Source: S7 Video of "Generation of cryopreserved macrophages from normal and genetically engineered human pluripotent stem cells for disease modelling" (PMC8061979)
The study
The authors differentiate macrophages from a normal male human iPSC line (01279) and from isogenic lines engineered with SNCA A53T, GRN R493X or MECP2 knockout changes, and compare their markers, phagocytosis, cytokine release and gene expression, both live (never frozen) and after cryopreservation.

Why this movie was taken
It is one of eight phagocytosis movies, a live and a cryopreserved culture for each line. This one is the live culture of MECP2 HM (hemizygous knockout, a Rett syndrome model). Cells were plated at 15,000 per well in 96-well plates in medium with M-CSF and IL-1beta; 24 h later pHrodo Red-labelled S. aureus bioparticles were added (0.5 µg per well). Single panel: phase contrast (grey) overlaid with red fluorescence. The pHrodo dye fluoresces more as pH falls, as in acidic compartments after uptake. IncuCyte S3, 10x, an image every 2 h for 6 days; printed clock 0d 1h 39m to 6d 0h 0m. Scale bar 400 µm; field 1.75 x 1.29 mm.

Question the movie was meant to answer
Do live MECP2-knockout macrophages take up the bioparticles, and how does the red signal change over 6 days?

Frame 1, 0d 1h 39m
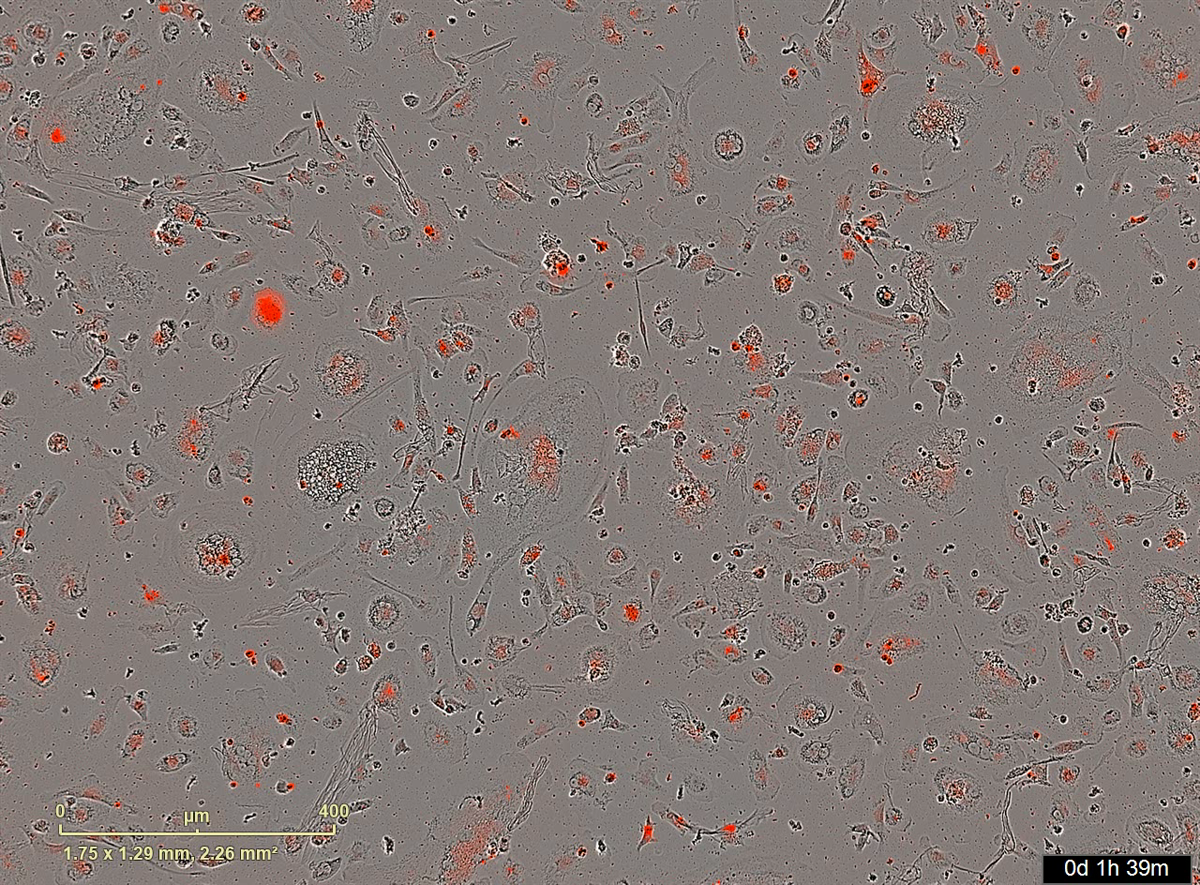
These are MECP2-null human macrophages made from iPSCs, kept alive by M-CSF and offered dead S. aureus particles. Macrophages normally bind such particles through scavenger, complement and pattern-recognition receptors, close actin-driven cups around them, and fuse the resulting phagosomes with endosomes and lysosomes. V-ATPase acidifies these compartments, so pHrodo brightens mainly after uptake, and its signal reports particle load and acidity together. MECP2 is a chromatin protein that binds methylated DNA; the experiment asks whether macrophages lacking it can still engulf and acidify, and how long the signal lasts.

By the first image, uptake is already under way. Many cells carry granular pHrodo signal clustered near the cell centre, where phagosomes are typically transported along microtubules to meet lysosomes, while their thin spread margins stay dark. Most of the fine specks between cells, probably free particles and debris, show little signal, as expected at neutral pH. Loading is uneven: some compact cells are bright, others nearly dark. The population is also mixed, with small round and spindle-shaped cells beside very broad, flat cells, some packed with vesicles; the largest may be multinucleated giant cells, but nuclei cannot be counted here. The few intense blurred patches may be particle clumps or loaded cells above the focal plane. Without the control line, this frame cannot show whether MECP2 loss alters uptake.

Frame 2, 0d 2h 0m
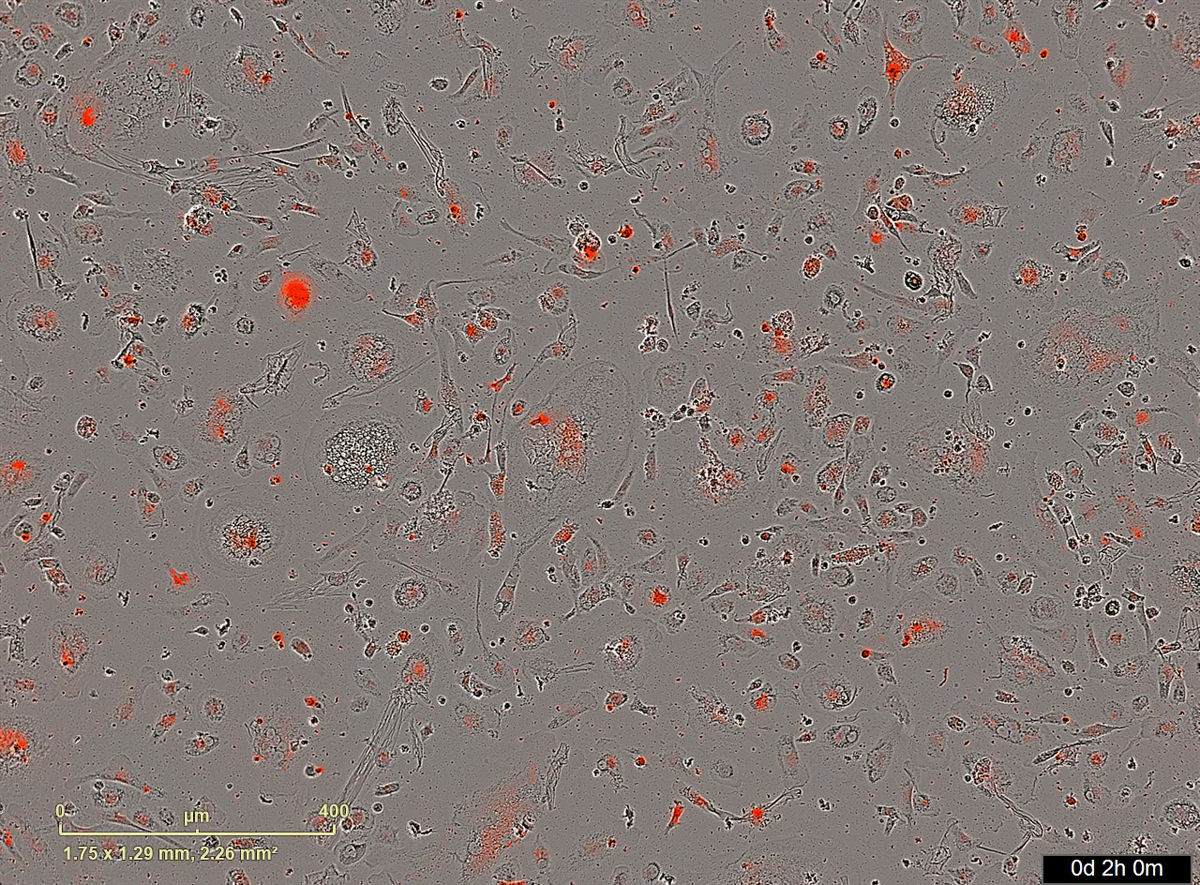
Over these 21 minutes the macrophages mostly hold and process what they have already eaten. Nearly the whole field shifts together, which is a change of framing rather than migration. Allowing for that, the same cells carry pHrodo in much the same central clusters, and no broad wave of new cells lights up. Acidification of a single phagosome typically takes minutes to tens of minutes, so this stable pattern suggests that many early phagosomes were already acidic by the first image, though modest continuing uptake could go unnoticed.

The giant vesicle-packed cell keeps only a few pHrodo-positive spots, so most of its vesicles probably contain no acidified particles; they could be lipid droplets or macropinosomes, for example. A small, phase-bright body now sits against its vesicle mass, but whether it is being engulfed or merely touching is unclear. Above this cell, a slender neighbour appears to have extended or moved along its long axis, as motile macrophages can through actin remodelling.

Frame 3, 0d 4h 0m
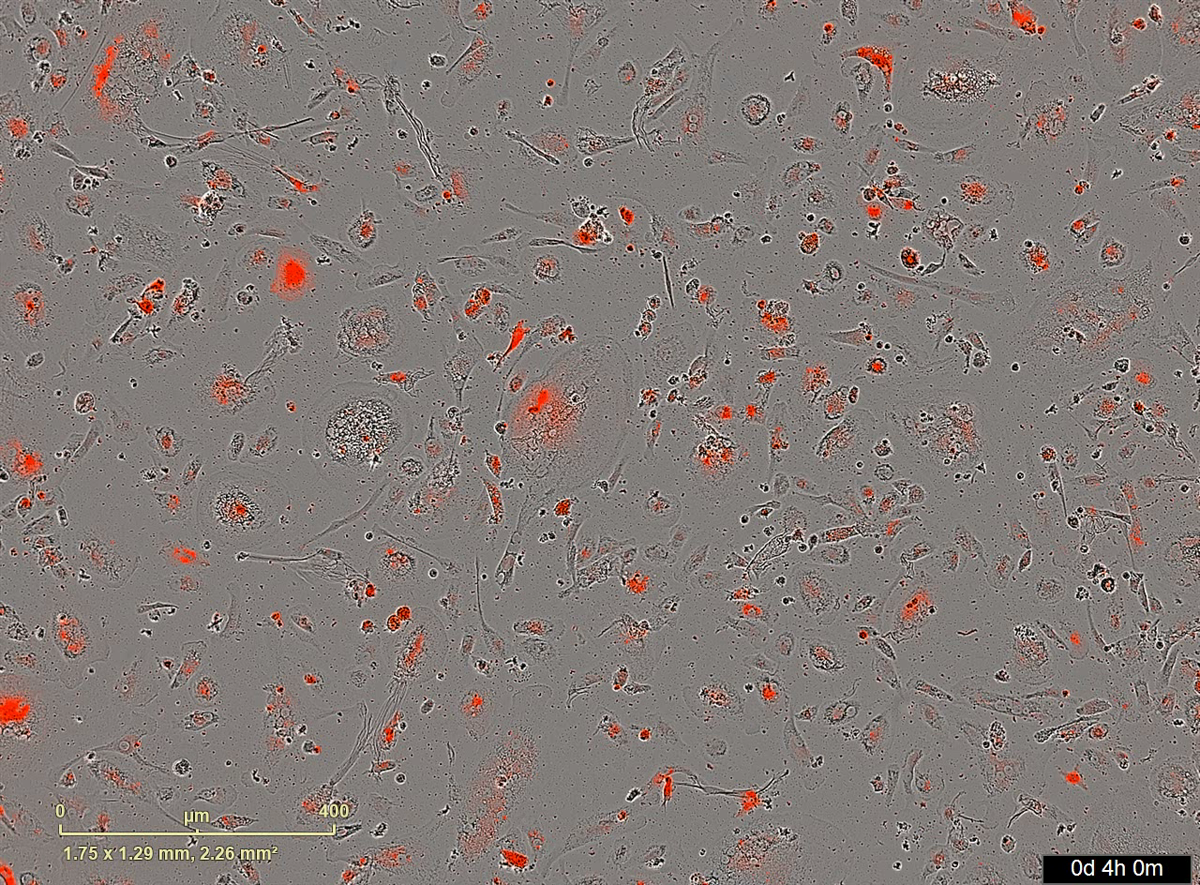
Over these two hours pHrodo rises sharply across the culture. Signal-bearing area grows from about 1.9% to 2.9% of the field, and the brightest pixels double in number, so many macrophages are taking up more particles, acidifying those already inside, or both. The rise is patchy: one of a pair of adjoining round cells, weakly labelled before, is now nearly as bright as its partner. Rounding and focus add to some cells, and new engulfment cannot be separated from maturation.

In a cell left of the vesicle-packed giant, an elongated band of signal is now a compact central cluster, consistent with dynein-driven phagosome transport, though the cell has also changed shape. A ruffled neighbour now touches it. A slender cell below the giant has put out a long, knob-ended process, and the bright star-shaped cell has pulled in its arms. Loaded MECP2-null cells therefore remain motile.

The giant still has few pHrodo spots. The phase-bright body remains at its vesicle edge without brightening clearly, giving no evidence of engulfment into an acidic compartment.

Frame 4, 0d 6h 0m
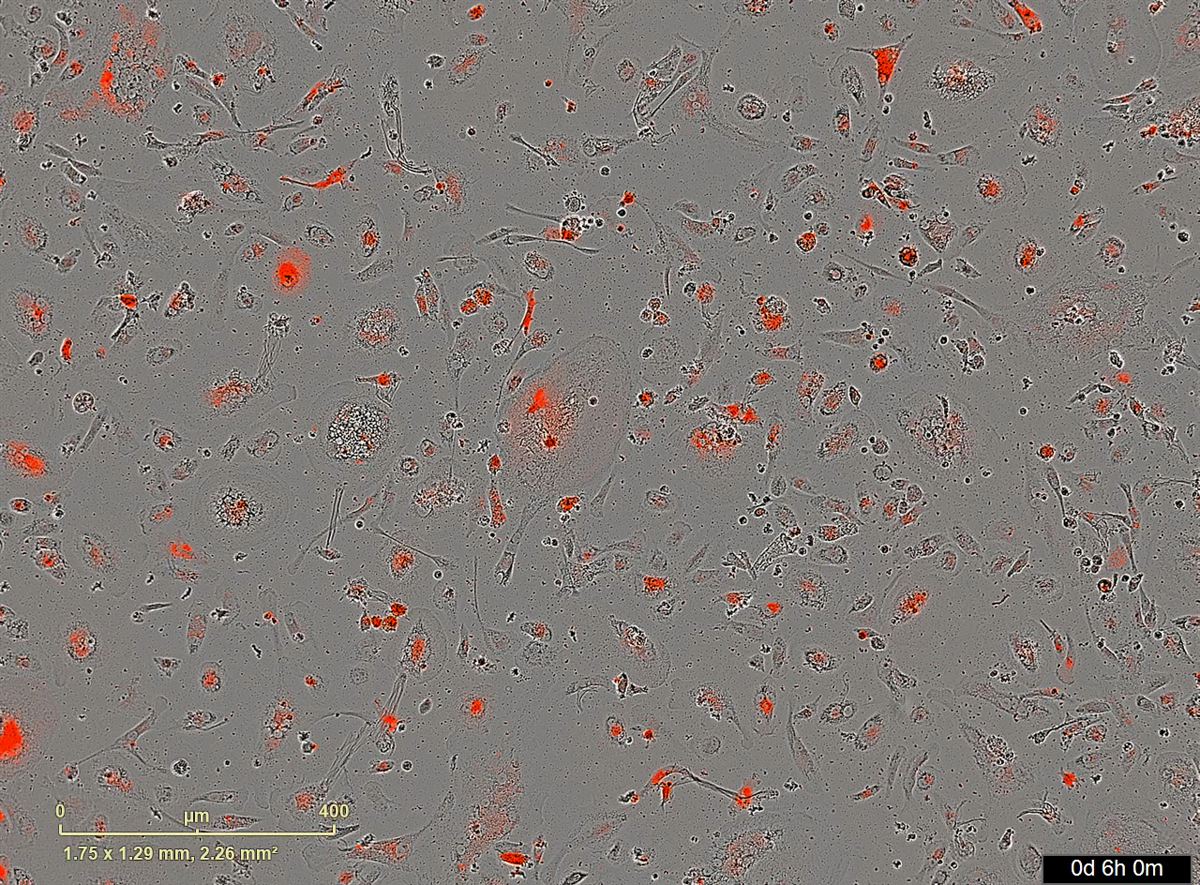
The loaded macrophages keep moving and changing shape, while pHrodo signal shifts cell by cell without a clear rise across the culture. Below and to the right of the vesicle-packed giant, strongly labelled round cells that were spaced apart now form a tight cluster of four. They may have migrated together, perhaps along chemokine gradients or by adhesion, but rounded, loosely attached cells could also have drifted.

The cell left of the giant has spread a broad margin, and its compact cluster is elongated again. Its earlier compaction therefore probably reflected cell shape more than one-way dynein transport. The smaller vesicle-rich cell below the giant has a dimmer, more dispersed centre. Redistribution of phagosomes, weaker acidification or a focus change could explain that.

The phase-bright body is no longer obvious at the giant's vesicle edge, and no strong new signal replaces it, so uptake remains unproven. One blurred patch at the field's left edge now resolves into a spread, loaded cell, supporting the idea that some such patches are cells lying out of focus.

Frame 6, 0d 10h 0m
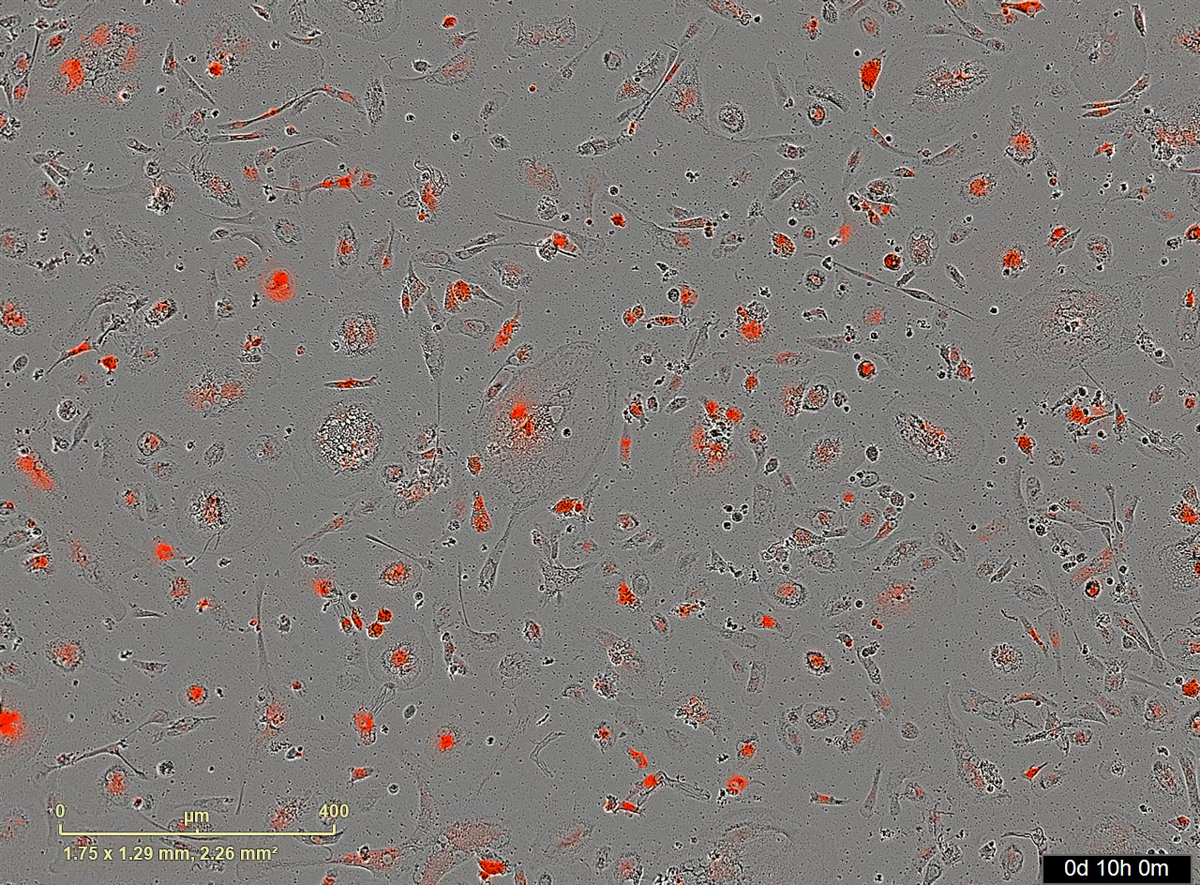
The macrophages keep crawling with their cargo, and pHrodo creeps up slightly over these four hours, with the loaded area growing by less than a tenth. The sharp rise has slowed, so uptake, acidification and degradation may be near balance, or most of each cell's load may simply be held in acidic phagolysosomes; the overlay cannot separate these. Many specks between cells remain dark, so the loaded cells have probably not exhausted the particles.

The four-cell cluster has loosened: two cells have elongated while two stay round. This weakens stable adhesion as an explanation and favours active, transient contacts. In the broad cell just below them, an elongated band of signal is now a compact central spot, though its changed outline could again explain this. Above the vesicle-packed giant, a compact loaded cell has stretched into a spindle without losing its bright signal.

The giant still holds only scattered pHrodo spots despite its many vesicles, so they are not filling detectably with acidified particles.

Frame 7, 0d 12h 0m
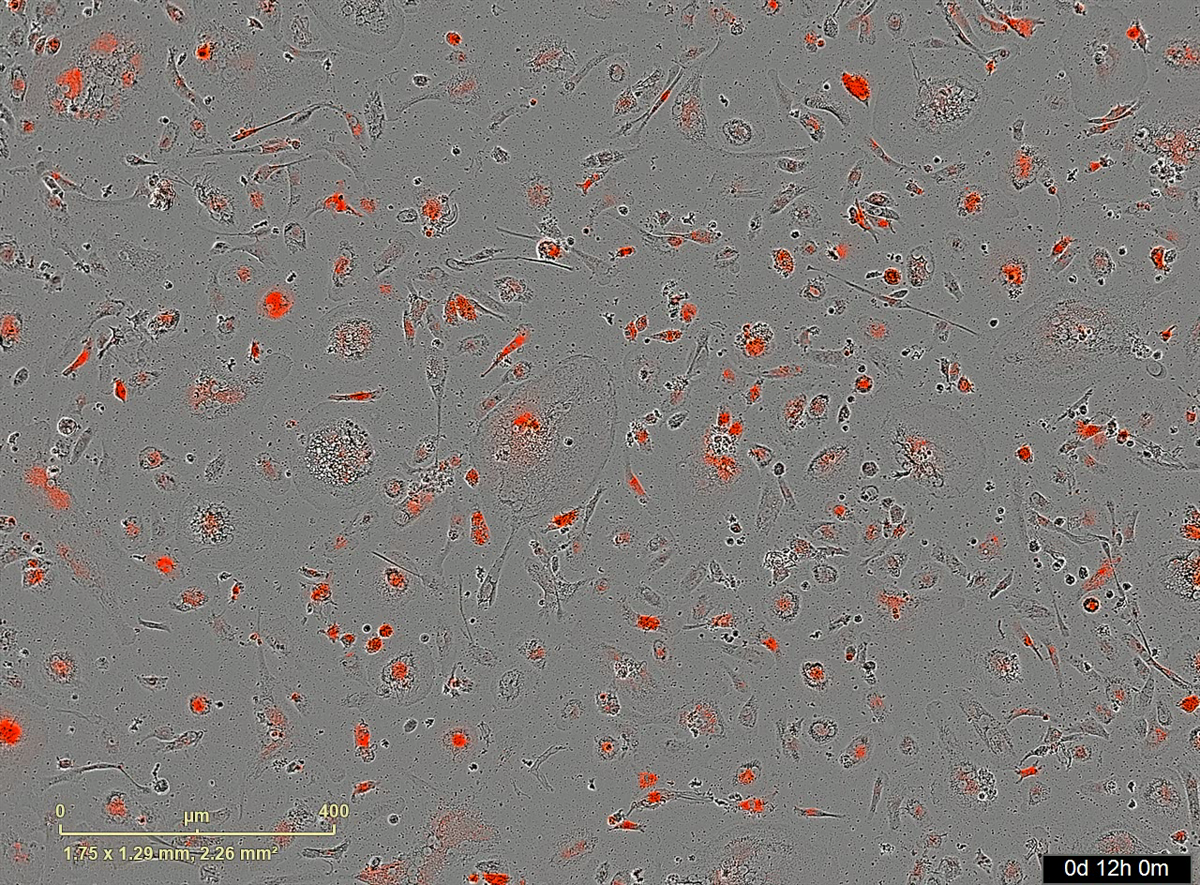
The macrophages keep remodelling and moving with their cargo, while pHrodo rises locally rather than across the culture. Beside the debris clump between the vesicle-packed giant and the very broad flat cell to its right, a weakly labelled area now holds a clearly loaded, rounded-to-elongated cell. Fresh uptake from the clump would explain this, but so would a loaded cell crawling out from under it.

Motility persists: above the broad cell, a bright spindle has stretched into a tapering tail, and to the cell's right, what is probably the same compact loaded cell has become a spindle and moved roughly 40 µm. Actin-driven protrusion and rear contraction probably power both changes, so carrying acidified cargo does not immobilise these MECP2-null cells.

The broad cell's central signal looks tighter, but it is also sharper, so focus may contribute as much as phagosome clustering. The giant has kept its vesicles and few pHrodo spots.

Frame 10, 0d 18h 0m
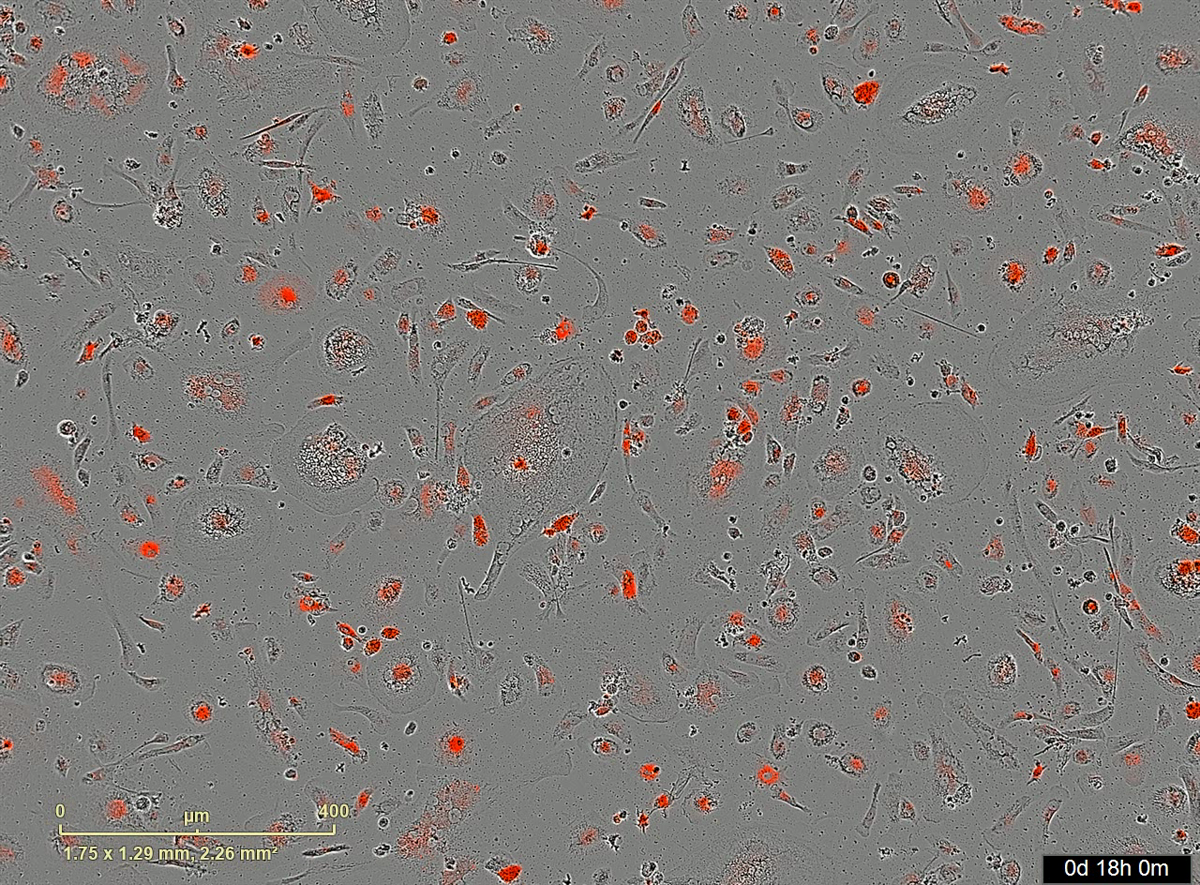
The MECP2-null macrophages continue to rearrange acidified cargo and reshape themselves, with no clear culture-wide gain or loss of pHrodo. In the very broad flat cell, the bright upper cluster first stretched across the vesicle field, then resolved into a faint upper haze and a compact spot below. Microtubule motors moving phagolysosomes could do this, perhaps with fusion, but altered acidity or focus could also contribute. The dimmer haze therefore does not demonstrate degradation.

Just above it, the bright spindle retracted its tail and rounded up yet kept its signal. To its right, several loaded cells gathered into a compact group, again suggesting motile contacts. Large cells remodel too: near the upper right, a rounded vesicle mass became elongated, probably as the cytoskeleton polarised.

The vesicle-packed giant now shows a broad, clear margin. A phase-bright clump moved along its vesicle edge, and only weak pHrodo spots lie nearby, so engulfment remains unproven.

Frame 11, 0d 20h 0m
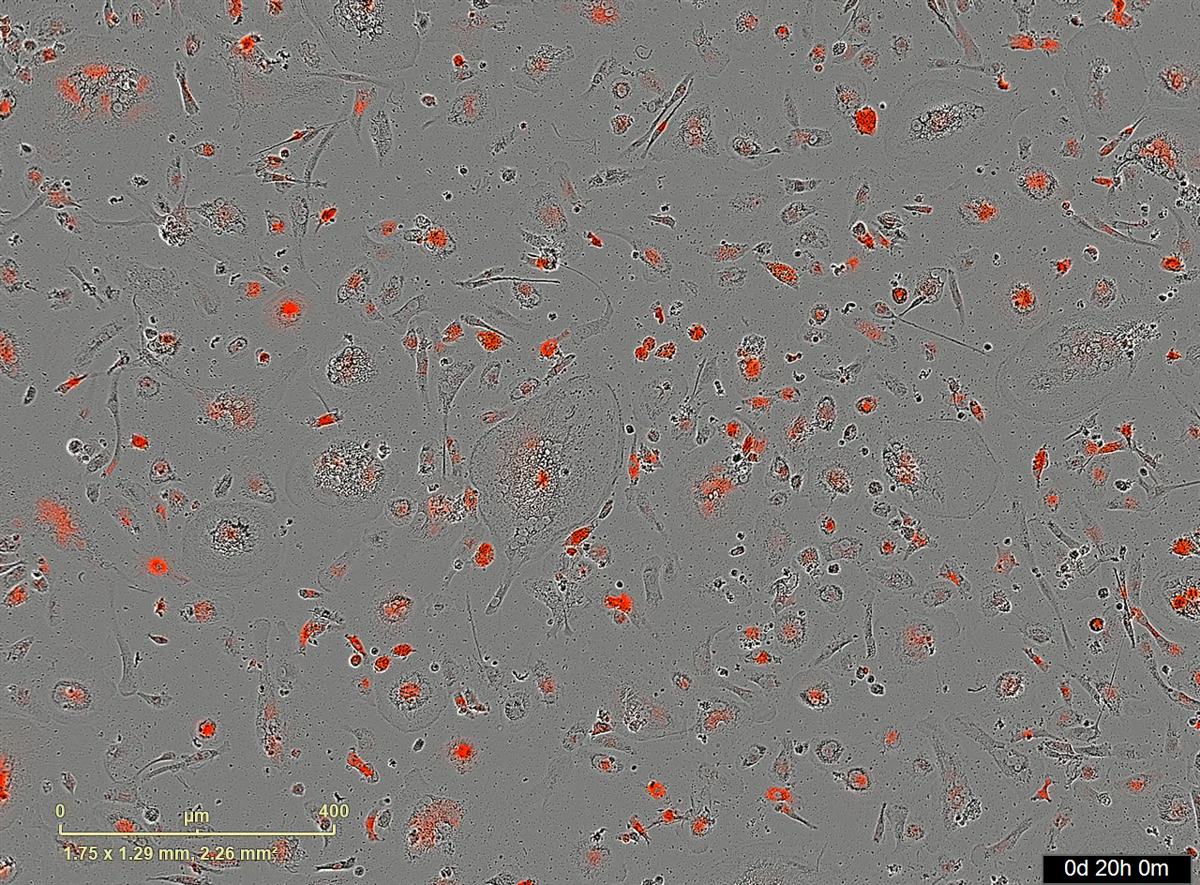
The MECP2-null macrophages keep their acidified cargo while changing shape and contacts, and pHrodo again shows no culture-wide rise or fall. The broad flat cell has kept its compact spot and fainter upper haze for two hours, so that spot is probably a lasting cluster of phagolysosomes rather than a passing focus effect. Large rounded bodies gathered near its tail are now clearer; they could be vacuoles or several nuclei.

Loaded neighbours stay mobile. Near its tail, one bright elongated cell has rounded up, while another has become a spindle along its edge. Above and to its right, one of four clustered loaded cells has separated, again favouring transient contacts over firm adhesion.

The vesicle-packed giant's vesicle mass has spread into a looser, wider patch, probably through cytoskeletal rearrangement or flattening. The clump beside it now lies by the upper edge and looks smaller, but without a matching bright phagosome it may simply have dispersed.

